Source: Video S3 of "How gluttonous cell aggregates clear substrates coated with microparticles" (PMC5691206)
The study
The authors use three-dimensional aggregates of cultured cells as a tissue model and ask how they interact with an adhesive surface littered with inert microparticles. They compare three particle types (amine polystyrene, carboxylate polystyrene, carboxylate silica) at different surface densities.

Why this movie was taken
It is the example for amine polystyrene particles (PsAmine200, hydrodynamic diameter about 0.8 µm). One aggregate of Ecad-GFP cells (mouse sarcoma S180 cells stably expressing E-cadherin-GFP) was placed on fibronectin-coated glass on which the particles had settled. Single panel: bright field in grey merged with particle fluorescence in red; the GFP does not appear to be shown as a separate colour. The particle density in this movie is not stated. ×10 objective, one frame every 10 min; the printed clock (hours:minutes) runs from 00:00 to 18:30. Scale bar 200 µm.

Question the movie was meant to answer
How do the aggregate and its cells behave over time on a particle-coated surface, and does the distribution of the particles change?

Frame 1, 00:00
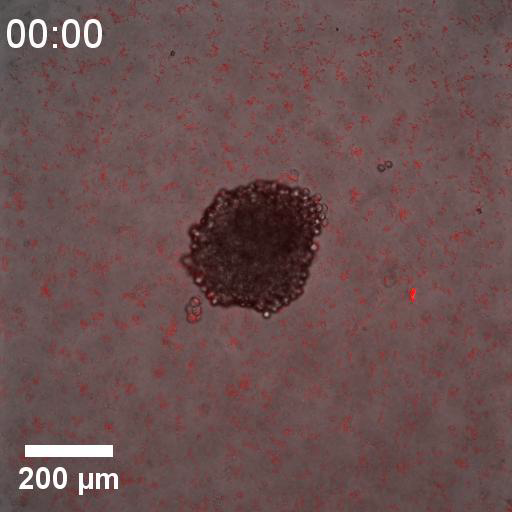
The aggregate is a ball of several thousand or so sarcoma cells held together by E-cadherin, whose junctions, with cortical actomyosin tension, make the tissue behave like a cohesive droplet. Fibronectin on the glass offers the opposing pull: cells at the base can bind it through integrins, extend protrusions and crawl outward. In other work on such aggregates, the balance between the two adhesions decides whether the tissue stays rounded, spreads as a continuous film or sheds single cells. Here the cells also meet loose amine polystyrene particles, which they could push aside, bind to their membranes or engulf. Binding or uptake would strip the surface, and particles could also mask fibronectin and weaken traction.

At this point the tissue is still cohesive and has not spread. It is compact, roughly 300 µm across and thick enough to block most of the light, with rounded cells studding its rim and no flat cell sheet around it. The particles lie in small clumps across the substrate, with no obvious cleared ring beside the aggregate, so removal has not visibly begun. A few rounded cells sit apart, and one small cluster beside the aggregate already carries particle signal, probably stuck to its membranes, although particles inside or beneath the cells would look similar.

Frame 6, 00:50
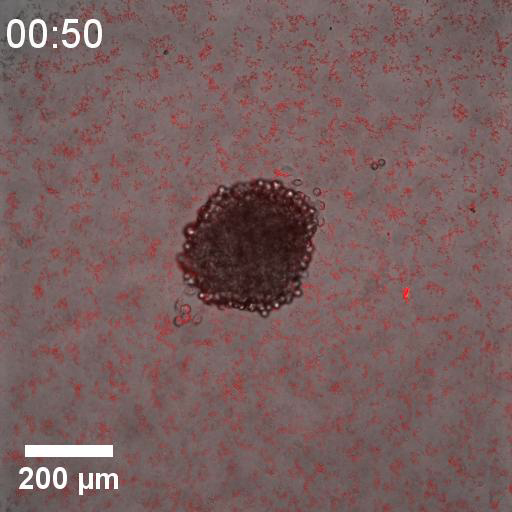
The aggregate is still in its adhesion lag: its base has probably begun engaging fibronectin through integrins, but E-cadherin cohesion and cortical tension hold it as a ball. Its diameter is essentially unchanged after 50 minutes, and no flat sheet extends beyond the rim.

The weakly held cells respond first. On one shoulder of the aggregate, rounded cells that had been packed against the rim now sit slightly apart, and the small neighbouring cluster has loosened from a compact stack into an open group. With few neighbours to bind, these cells may be drawn outward by the substrate, though weak or damaged cells simply coming loose would look similar.

Particle gathering may have started locally. Beside a lone cell just off the rim, diffuse particle signal condensed into a compact streak within the first 10 to 20 minutes, as expected if the cell pulls in bound particles; uptake cannot be distinguished. Elsewhere the particles look crisper and denser, probably from focus or continued settling, and no cleared ring surrounds the aggregate.

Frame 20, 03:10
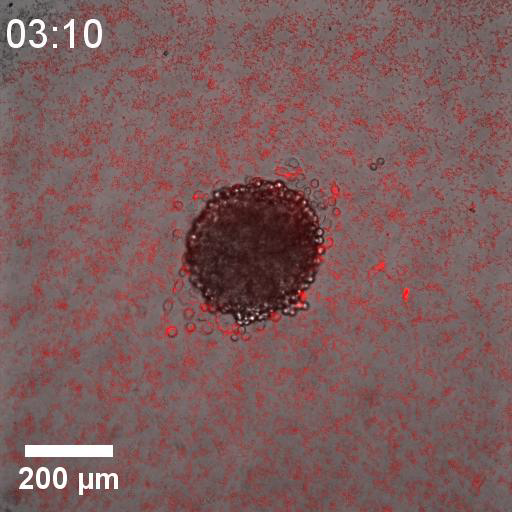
The tissue is now shedding cells while its body stays cohesive. Up to about 01:40 only a few cells sat off the rim; from 02:00 more appear around much of the base, mostly separately, and by 03:10 they form a loose fringe about one to three cells deep. Several are oval or teardrop-shaped, which favours crawling on fibronectin over weak or damaged cells simply falling off. The aggregate itself has rounded its uneven outline and barely widened, consistent with E-cadherin adhesion and cortical tension acting like surface tension. No continuous film has formed, so at the edge substrate adhesion is probably beginning to overcome cell–cell adhesion.

The shed cells are also gathering particles. Signal strengthens on many of them, sometimes as a ring around the cell, suggesting particles bound at the surface or held just inside. Well to the right of the aggregate, a compact signal has also built up from about 01:30, probably on a lone cell whose round outline had faded as it flattened. A pair of small, round, immobile cells nearby stays almost bare. Collection may therefore need spreading, motile cells, but a pair that never spreads could also be dying, so this is weak evidence. Clearance remains local, without a continuous bare ring.

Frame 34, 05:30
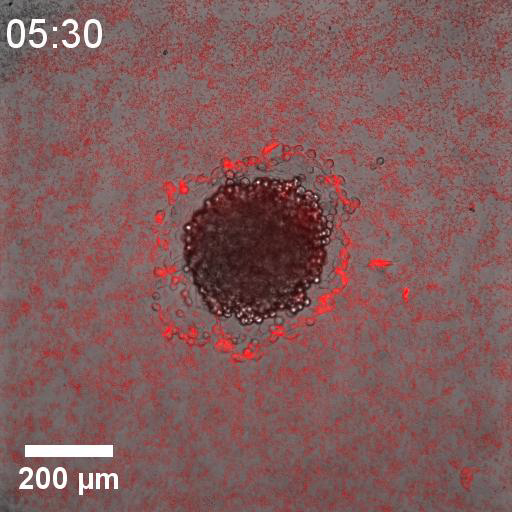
The tissue has moved from scattered shedding to spreading on all sides, and the spreading cells are now sweeping the substrate. The fringe closed into a nearly complete ring whose front lies roughly 40–100 µm beyond the aggregate, farthest at the lower left and upper right. Most sectors advanced at about 20 µm/h, while the lower-left cells, which left early, held position as others caught up. The aggregate itself barely widened, so cells are probably being recruited from its base as integrin traction overcomes local E-cadherin cohesion.

Particles are now concentrated on the front cells, and the zone behind them is largely bare. Cells nearer the aggregate carry little signal, as expected if the leaders meet the particles first and bind or engulf them; some may also be pushed ahead. Faint outlines in the bare zone suggest flattened cells, so a thin film may be forming rather than only single cells escaping.

One isolated, loaded cell has stretched into a spindle. One of the bare round pair collapsed to a faint remnant between 05:10 and 05:20, probably a dying cell that lysed. The pair's lack of particles therefore says little about what healthy cells need for capture.

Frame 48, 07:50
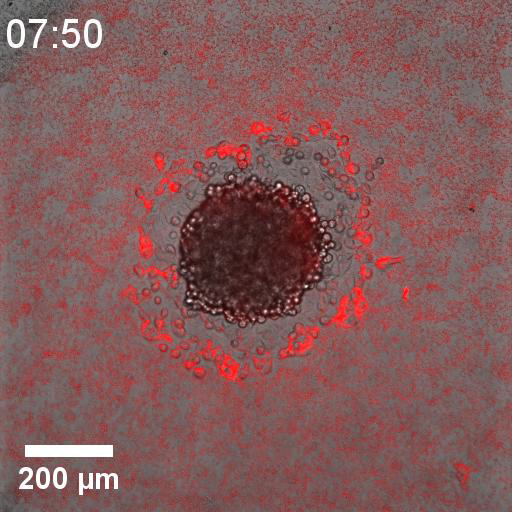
The tissue keeps feeding migrating cells onto the fibronectin without flattening. The leading ring advanced steadily in all directions, at roughly 15–20 µm/h and nearer 30 µm/h along the upper side, while the aggregate stayed about 320 µm wide. E-cadherin cohesion and cortical tension therefore still hold the bulk round, and cells probably leave from its base.

The leaders' progress has widened the stripped zone to about 60–120 µm. Particle signal travels with clusters of front cells and no ridge builds ahead of them, which favours binding or uptake over pushing. Heavily loaded clusters still move, so their cargo has not stopped migration. Many followers, especially on the upper right, are nearly bare, as expected if leaders have already taken the particles.

Gaps separate the front clusters, but faint flattened outlines and rounded cells fill the space behind. The spread layer is thus probably a loose, partly connected sheet, with cell–cell contacts repeatedly yielding to traction.

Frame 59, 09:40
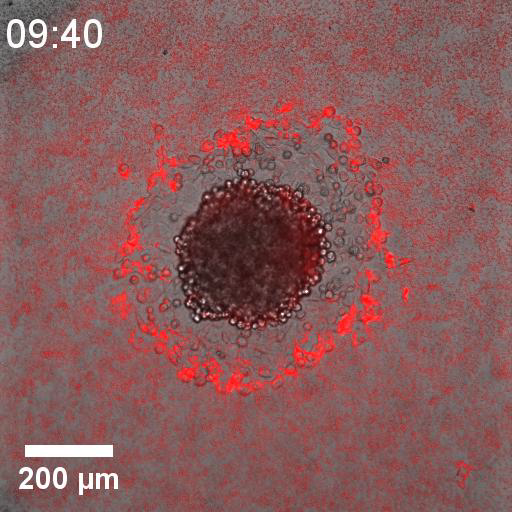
The tissue is still feeding cells outward, and the loaded leaders continue to collect particles without stalling. The leading edge advanced about 25–30 µm in most directions, near 15 µm/h and perhaps slightly slower than before. It now lies roughly 110–160 µm from the aggregate, and about 200 µm at the upper right, while the aggregate has barely widened. Supply from the base therefore still feeds a loose spread layer rather than the whole droplet flattening.

On the left flank, leaders have come into a more continuous arc, and on the right the ring has almost caught the spindle cell that had run ahead. A few loaded cells now stand alone beyond the upper-left front, so cell–cell contacts probably still yield locally even as neighbours stay grouped. At the upper right, the survivor of the round pair shrank to a small dark body between about 08:00 and 08:50, as a dying cell would. Arriving migrating cells have since shifted it about 10–15 µm outward, so the front displaces cell debris as well as particles.

Particles remain untouched just outside the ring and sparse inside it, consistent with contact-dependent capture. Followers on the right have become more numerous but stay mostly bare, so their low load probably reflects an already stripped surface rather than inability to bind. Particle signal has also strengthened within the right side of the aggregate's outline, perhaps on basal cells. Whether particles are engulfed or surface-bound remains unresolved.

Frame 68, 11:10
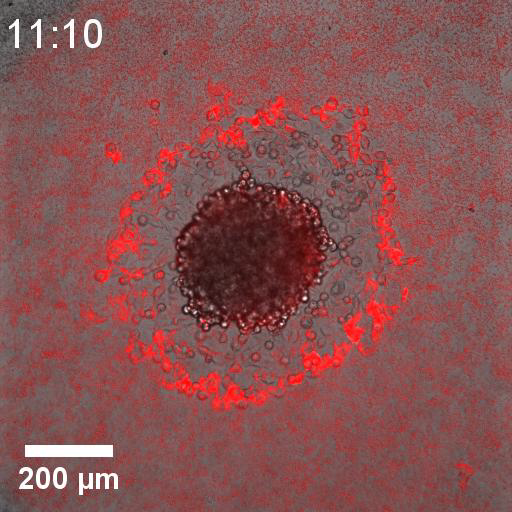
The tissue is still spreading as a loose, leader-fronted layer, and the cells that have left their neighbours now travel fastest. The ring advanced about 25–35 µm along most of its left, right and lower edges, or 15–20 µm/h, so the slight slowing suspected earlier has not continued. Two detached cells beyond the upper-left front moved about 45–60 µm, even though one is clearly loaded with particles. Release from E-cadherin contacts probably frees them from drag by followers, although open fibronectin ahead could also help.

Load alone does not set speed: the loaded spindle cell on the right hardly moved, and the ring has now reached it.

Particle-rich clusters have thickened into longer arcs along the left and lower front, as expected if capture continues. Some followers below the aggregate carry modest signal, so the swept zone probably retains a few particles or followers keep earlier cargo. The aggregate's width is unchanged, so its bulk still resists flattening.

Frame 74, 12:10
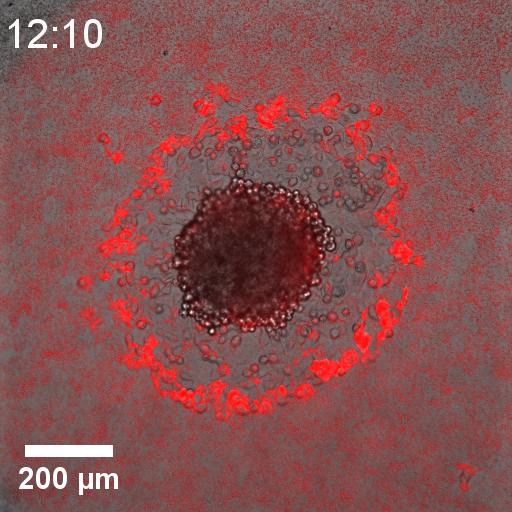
The tissue is still feeding cells from its rim into the spread layer, but the advance is now uneven. Loaded leaders on the right and lower right moved about 25–30 µm in the hour and those below about 15–25 µm, while much of the upper front hardly moved. At the upper rim of the aggregate, a short stack of rounded cells lengthened into an outward file, which suggests that cells there peel away while still partly held by E-cadherin contacts. The aggregate's width did not change.

The earlier idea that detached cells travel fastest does not hold here: of two at the upper left, one moved only about 15 µm. The other crawled about 30 µm but left behind the dense particle clump it had been towing, joined to it only by a thinning loaded strand. No rounded cell outline shows in the clump, so it is probably shed cargo or a stretched trailing edge, though a very flat cell is possible. Some of the load may thus be held outside the cell body and be lost again.

At the upper right, a nearly bare cell now sits among loaded leaders. Front position therefore need not mean a heavy load, perhaps because this cell arrived recently over swept glass.

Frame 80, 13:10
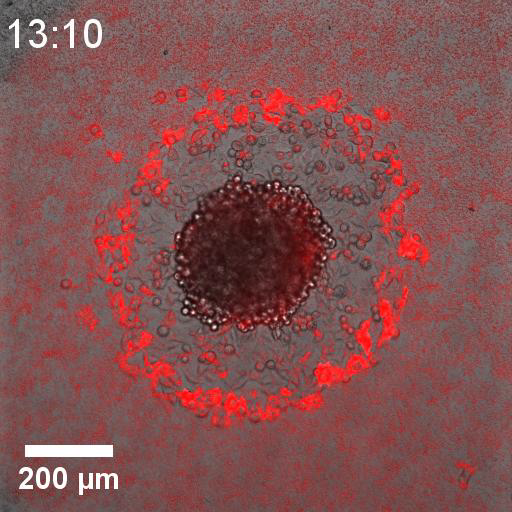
The tissue keeps spreading, but its loaded leaders now advance by turns. The front below moved about 15 µm in the hour. The heavily loaded group on the lower right, among the faster leaders before, gained only about 5–10 µm, while a cluster on the upper front that had stalled moved about 20–25 µm. The similarly loaded cluster on the right advanced about 20 µm, so pauses probably reflect local traction and neighbour contacts more than cargo.

At the upper rim, the file of rounded cells has separated from the aggregate and now sits as a loose group just outside it, consistent with E-cadherin contacts yielding. The aggregate's width has not changed.

Contacts also yielded at the front: from about 12:20 a loaded cell broke away from the upper edge and crawled roughly 55 µm to lie beside a lone, stationary loaded cell. A lone cell on the left crawled about 40 µm outward over particles. The upper-left cell that had been towing a particle clump moved about 25 µm; the strand between them parted and the clump stayed put, as expected of dropped cargo.

Below the aggregate, elongated flattened outlines now stand out in the stripped zone, partly perhaps through focus. They strengthen the case for a thin, loosely connected cell layer beneath or among the rounded followers.

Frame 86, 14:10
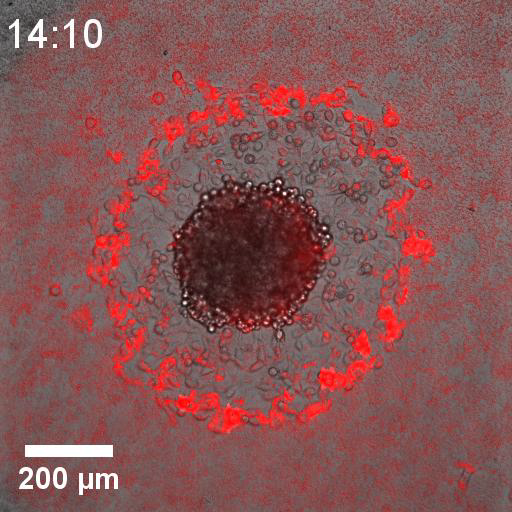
The tissue is still spreading, probably with contacts inside the layer being broken and remade. Most of the front gained only about 10–15 µm. Below, the loaded band drew into denser clusters with a thinner stretch between them, consistent with E-cadherin contacts pulling leaders together while traction opens gaps.

Cells outside the ring still move by turns: the loaded cell that had broken from the upper front turned outward and crawled about 40 µm, and the lone left cell about 25–30 µm, while the loaded cell it had briefly joined at the upper left barely moved.

The aggregate's rim is still being pulled on. At its lower edge, where a cell has protruded since about 12:00, the protrusion has sharpened into a tapered outline pointing outward, probably drawn by substrate adhesion while its rear remains attached. Near the lower-left rim, a large rounded cell gave way around 13:40 to two smaller touching cells. This is probably a division, although two overlapping cells separating could look similar, and it would mean proliferation also feeds the layer.

Flattened outlines are clearer across the stripped zone, which stays bare behind the leaders.

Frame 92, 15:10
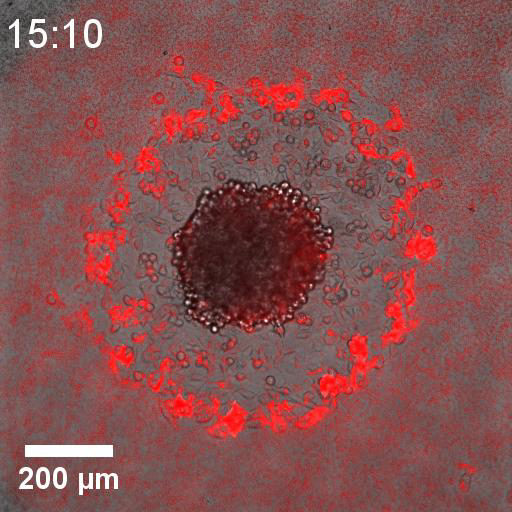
The layer is still spreading, but cohesion and traction now compete visibly within it. Along the left, loaded leaders advanced about 20 µm, while most of the upper front hardly moved and the lower and right fronts gained only about 10–15 µm. At the lower left, a loaded strand drew into a compact cluster, leaving gaps beside it, as expected if E-cadherin contacts gather leaders while their traction pulls groups apart.

At the upper right, one cell crawled about 25 µm ahead with a loaded strand trailing to the ring, perhaps a stretched contact or its own rear. The loaded runner at the upper left gained another 35 µm, while the loaded cell it had left behind there stayed put.

Behind the front, small groups of rounded cells became more distinct on the left and below. They may be weakly spread followers re-adhering to each other, though rounding before division or a focus shift is possible. The tapered cell at the lower rim pulled back rather than leaving, so projection does not guarantee escape. The aggregate's outline is rougher, but its width is essentially unchanged.

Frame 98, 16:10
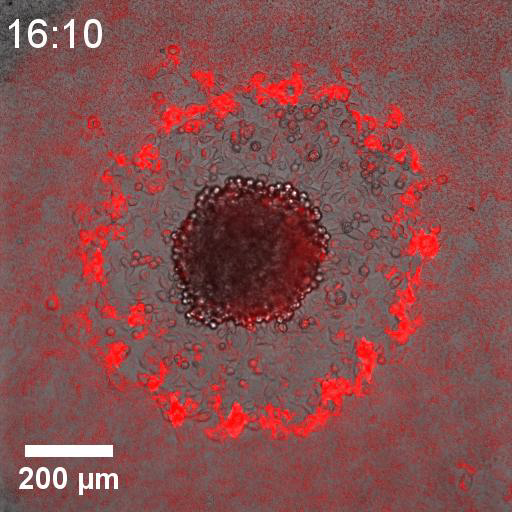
The layer is still spreading, but slowly and unevenly, as cell contacts at its edge are pulled on and released. At the upper right, the cell that had run ahead moved about 15–20 µm and lost the loaded strand linking it to the ring. Traction therefore probably overcame an E-cadherin contact, although retraction of the cell's own rear would look similar. The leading upper-left cell crawled another 25 µm, while the loaded cell it had left behind and the lone left cell hardly moved.

Near the lower left, a loaded strand contracted into a compact cluster with little net advance, suggesting mutual adhesion and contractility outweighed outward pull there. Left leaders still gained about 15 µm, whereas the lower front barely moved. Behind the left front, four rounded followers rearranged into a short chain but stayed close, which fits re-formed contacts.

The aggregate's recently rough rim has smoothed without widening, as expected if tissue surface tension still restores its outline. Particles remain beyond the ring, and the swept zone is still largely stripped.

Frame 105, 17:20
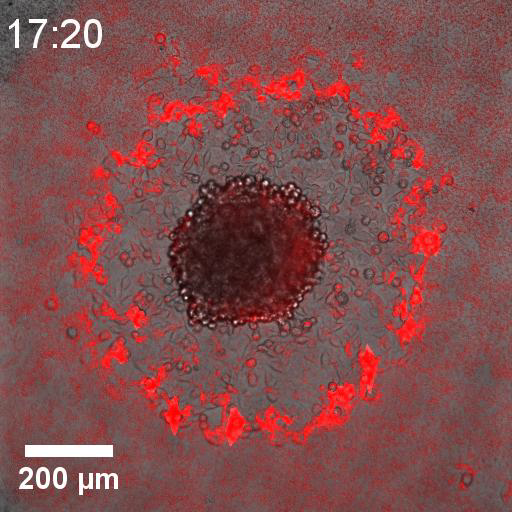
The loaded leaders are now tightening into contractile groups more than advancing. Much of the front gained only about 10–20 µm in 70 minutes, and the large cluster on the right hardly moved. Along the lower edge, clusters drew into compact, star- or kite-like forms with pointed corners, and the one at the lower right became narrower and longer by 16:40. This fits E-cadherin-linked cells pulling on one another and on a few firm fibronectin anchors. At the upper right, separate loaded clusters merged into a more continuous band, so contacts probably still form as well as break.

The upper-left runner crawled about 35 µm, while the ring finally reached the stationary loaded cell it had left behind and, nearby, the clump dropped hours earlier. From about 17:00, two round, sparsely loaded cells became distinct at the lower-right front; rounding before division or weakened substrate adhesion is possible, but neither has been shown to divide or detach. Just beyond the lower-left front, a flat cell among particles rounded up nearly bare, leaving a particle patch on the glass around it; lying over particles is therefore not the same as taking them up.

Small cells crowd just off the lower-right rim, suggesting continued supply from an aggregate that has barely widened.

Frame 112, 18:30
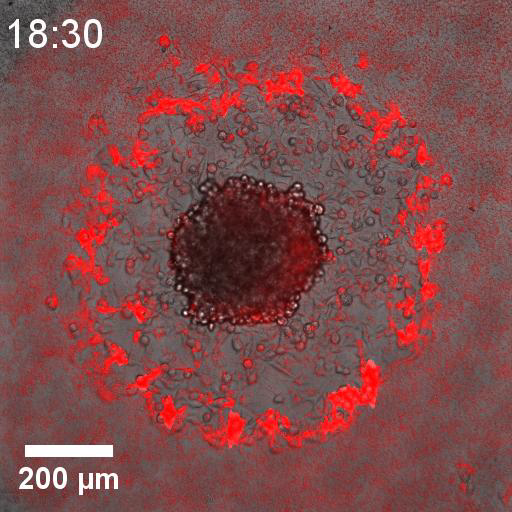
By the end, the loaded leaders are holding and regrouping more than advancing. Most of the front gained 0–20 µm in 70 minutes; the large right-hand cluster stayed put, while a smaller one just below it moved about 20 µm outward. At the lower right, the kite-shaped group slid along the edge and joined the neighbouring band by about 18:00, widening the gap on its other side. This suggests E-cadherin contacts and contractility pulling leaders together faster than traction spreads them. The upper-left runner paused and rounded up, again intermittent crawling.

Cells also appear to be dividing. Far outside the ring, an isolated cell that had rounded up by 17:20 became two bodies at 18:00, which were flattening again by 18:30. Behind the lower-right front, a nearly bare cell rounded up at about 17:30 and became two touching cells at 18:10. Rounding, splitting and respreading fit mitosis, though without a nuclear label it is not proven.

Over 18.5 hours, the tissue has cleared a zone about 130–230 µm wide, mostly near 200 µm, and concentrated its particles on a cellular ring whose front lies up to about 300 µm out, while its cohesive core has widened little. Migration and capture therefore redistributed the particles, but uptake versus surface binding remains unresolved, as does whether their load slowed the leaders.

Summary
The tissue behaves as a cohesive droplet whose edge is pulled apart by the substrate. E-cadherin adhesion and cortical tension probably hold the core, while integrin traction on fibronectin probably draws cells out at its base. For about 2 h the aggregate mostly settled. Between 02:00 and 03:10 it shed a loose fringe, and by 05:30 this formed a nearly complete ring. The front then advanced at roughly 20 µm/h until about 12:10, and at roughly 11 µm/h and more unevenly afterwards, reaching about 230–300 µm from the rim by 18:30. The core widened only from about 310 to 340 µm.

Leading cells gathered particles on contact and carried them outward, leaving largely stripped glass to sparsely loaded followers. The layer is discontinuous: flattened and rounded cells fill its interior, and loaded clusters mark its edge. From about 14:10, and especially after 17:00, those clusters merged, separated and tightened, consistent with cell–cell contacts and contractility competing with traction. A few cells probably divided (13:40, 18:00, 18:10).

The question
The movie answers both parts clearly at a descriptive level. The aggregate stays cohesive while emitting migrating cells, and the particles change from a scattered carpet (00:00) to a cell-borne ring around a largely cleared zone (05:30, 12:10, 18:30). Particles beyond the ring persist, and signal travels with the cells, so contact-dependent capture explains this better than loss into the medium.

The mechanism is only partly answered. Bright field with particle fluorescence at ×10 cannot separate uptake from surface binding. The paper's carboxylate polystyrene and silica movies show the same pattern, a loaded ring around cleared glass, so amine chemistry is not required for capture. The carboxylate ring also slows after about 12 h (roughly 17 to 11 µm/h), so the late slowing is not peculiar to amine particles. Those movies are single examples that may differ in particle density and aggregate size, and none is particle-free, so whether particles alter spreading stays open. In other work, positive charge increased uptake of polystyrene nanoparticles by non-phagocytic cells, in serum-free medium (PMC6316338); an effect of amine on amount or location of the load is therefore still possible here.

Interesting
1. Heavily loaded leaders gather into compact, sometimes pointed clusters (15:10, 18:30), whereas many sparsely loaded followers look separate. Surface-bound particles might bridge cells, or front cells may simply cluster. Loaded front clusters also form in the carboxylate movie, so any bridging need not depend on amine charge. Clustering: confident; bridging: speculative. Test: compare particle-free aggregates and E-cadherin blockade, and image particles between membranes by confocal microscopy.

2. A migrating cell at the upper left towed a dense particle clump, then left it behind (11:10–12:30); the clump stayed put until the ring reached it. Part of the load may therefore be held outside the cell body and be lost again. Moderate confidence; one clear case, and a very flat cell could hide in the clump. Test: quench external fluorescence in live cells and track load per cell.

3. A bare round pair near the aggregate is probably dying rather than unable to capture: one member collapsed at 05:20, the other shrank by 08:50, and the front then pushed the remnant outward (to about 11:00). Another movie from the paper is described as showing phagocytosis of cell debris by the spreading film. Displacement: confident; death: moderate; engulfment is not shown here. Test: a viability dye and confocal imaging of debris at the front.

4. Particle signal within the core's outline strengthens on its right side from about 07:50 and below from about 10:30, but not lastingly on its left. Basal cells may collect trapped particles, or loaded cells may remain in the core. Moderate confidence; scattering or out-of-focus light could contribute. Test: confocal sections, and photoconvertible cells to track exchange.

